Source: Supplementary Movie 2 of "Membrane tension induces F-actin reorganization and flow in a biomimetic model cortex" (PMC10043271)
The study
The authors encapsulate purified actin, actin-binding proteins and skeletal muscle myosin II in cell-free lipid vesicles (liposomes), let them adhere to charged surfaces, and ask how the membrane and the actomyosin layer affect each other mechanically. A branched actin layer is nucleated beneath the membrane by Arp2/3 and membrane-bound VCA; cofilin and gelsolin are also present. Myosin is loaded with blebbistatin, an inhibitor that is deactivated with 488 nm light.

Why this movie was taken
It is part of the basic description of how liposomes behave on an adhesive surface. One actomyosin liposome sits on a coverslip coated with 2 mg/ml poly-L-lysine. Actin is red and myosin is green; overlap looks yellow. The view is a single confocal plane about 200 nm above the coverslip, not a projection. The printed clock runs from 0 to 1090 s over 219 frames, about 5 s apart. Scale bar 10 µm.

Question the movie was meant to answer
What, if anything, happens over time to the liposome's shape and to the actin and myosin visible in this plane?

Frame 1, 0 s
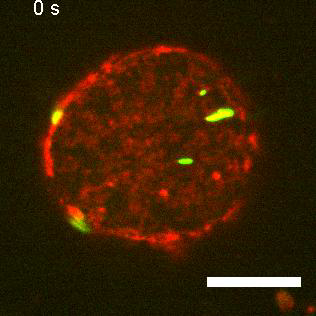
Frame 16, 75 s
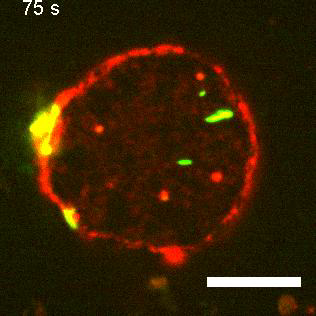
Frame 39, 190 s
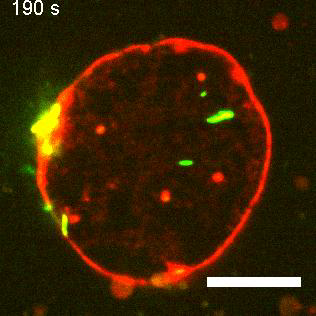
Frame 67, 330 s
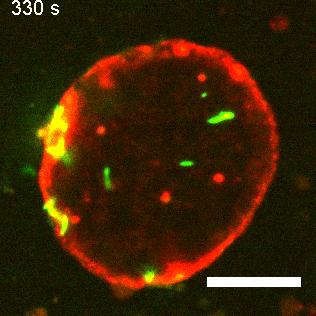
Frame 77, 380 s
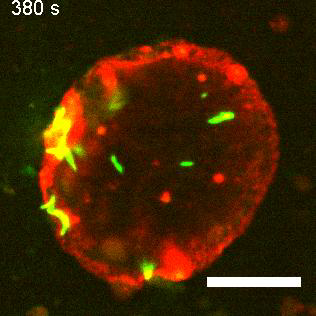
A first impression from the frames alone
Abrupt actin bulge that recruits myosin within about 10 s. Seen: at about 30-40 s an actin-rich mass appears outside the established rim, then myosin accumulates in it and keeps rising. It forms where the rim was thick and a small myosin assembly already sat, not where the rim was thin. The actin-first order and this location are unexpected if the membrane fails at its weakest cortical site. Inference: the thick actomyosin patch may be a stress concentrator, a rupture site that later plugs, or dome material dropping into the plane. The flank then hardly moves, so the mass may also pin the edge.

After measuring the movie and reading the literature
Side clump does not show actin before myosin
In one artificial cell, a bright clump beside the spreading edge shows actin and myosin from the same moment, so actin arriving first is not supported; it may be an existing clump moving into the thin imaged slice, but no view from the side exists to prove it.

In this movie a lipid vesicle lined with actin and myosin settles on sticky glass. The first reader saw an actin mass appear on its left side at 30-40 s and then gather myosin, and asked whether the membrane fails where the cortex is thick. This is one event in one liposome, and no side view or membrane dye exists for it, so its cause cannot be tested here.

The mass is real. Outside the left rim, red rises from baseline at frame 5 to 114 grey levels above it at frame 10, by a bright rim stretch and an existing myosin spot.

Actin first is not supported. Green rises in the same frames, with a median per-pixel lag of zero over 711 pixels at 5 s sampling. Its green/red ratio of about 0.55 exceeds the bleed-through bound of about 0.08. Red saturates first, so the mass looks red and then yellow. It does grow more myosin-rich: green/red at matched red rises from 0.4 to 1.2, partly through blur.

I favour, at about 0.55, an aggregate on the wall just above the slice moving into it. The mass sharpens in green from 0.15 to 0.22 between frames 9 and 10 while rods on the glass stay constant; the lower-left spot sharpens too. In Movie 8 defocused light outside the rim fades as a patch brightens inside.

Much speaks against certainty. Only 2 of 3 early objects sharpen; the second blob beside the mass does not. The mass's sharpness first falls (0.177 to 0.146) and its area doubles. The haze outside keeps rising after the mass is sharp, whereas descent predicts a fall. Haze before the event is barely above background. The mass lies outside the rim, which needs an overhanging wall, yet the one side view, of another liposome, leans inward.

The best rival, at about 0.2, is a local leak: inner red falls from 95 to 54 over frames 3-20 and the haze grows. That fall is spread over the disc and starts slightly earlier, and the paper attributes central loss to disassembly with peripheral regrowth. Growth in place is about 0.12. Pinning is untested, since much of the still arc carries no mass.

No outside bulge was seen in 4 of 4 other movies opened, which are too slow to test the order. The paper uses this movie for flattening, and Supplemental Fig. 1A appears to start after the mass is present. What remains is a caution about reading recruitment from one plane and a saturated display.

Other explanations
1. Local leak or cortex extrusion at the contact line, later plugged (about 0.2). For: mass outside the rim; one-sided green haze to about 3 um that keeps growing; inner red falls about 95 to 54 between frames 3 and 20, inner green 34 to 25. Against: the inner fall starts near frame 4, before the mass, and is spread over the disc; the paper explains central loss by disassembly and peripheral reassembly; out-of-focus light could also give haze. Test needed: lumen or membrane dye; not available.
2. In-place growth or gathering of actin and myosin (about 0.12). For: area and green/red ratio grow. Against: zero median lag; the paper's spots are about 1 um and inside the contact line.
3. Outside debris landing on the edge (about 0.06). For: debris lands elsewhere in view. Against: the mass looks continuous with the rim.
4. Bleed-through, focus drift or splice as sole cause (about 0.03): checks speak against.
5. Pinning of the edge: not tested; 220-280 deg is equally still without the mass.

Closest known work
Nearest: PMC10043271 (source; opened). Same liposome; reports flattening that brings apical and basal cortex into one slice. Left over: the early arrival of this one flank mass, which it does not describe in what I read; no new mechanism is shown.
PMC12139798 (opened, keyword passages): liposomes imaged at the equator in which cortex forms, myosin then localises on it, and the cortex ruptures or detaches to bleb. Similar order to the reader's claim, different proteins, not the basal plane.
PMC11236970 (opened, keyword passages): light-activated myosin leaves asters/aggregates on the liposome surface; no flank mass in the passages read.
PMC6301914 (opened, keyword passages): active vesicles on adhesive glass, bottom-slice images, bursting; no such arrival in the passages read.
Searches gave nothing closer.

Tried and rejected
Actin-first order: not supported by onset lag or by ratios. Bleed-through: too small. Focus drift: rods stay sharp. Pre-event haze above the plane: 2-3 grey levels, inconclusive. Sharpness of the second blob: no gain, against my reading. Inner rod as a control: noisy (0.39-0.43 at peak 37), moves in and out of focus, not used. Radial contours unreliable at several angles. Location statistics: impossible with one event.

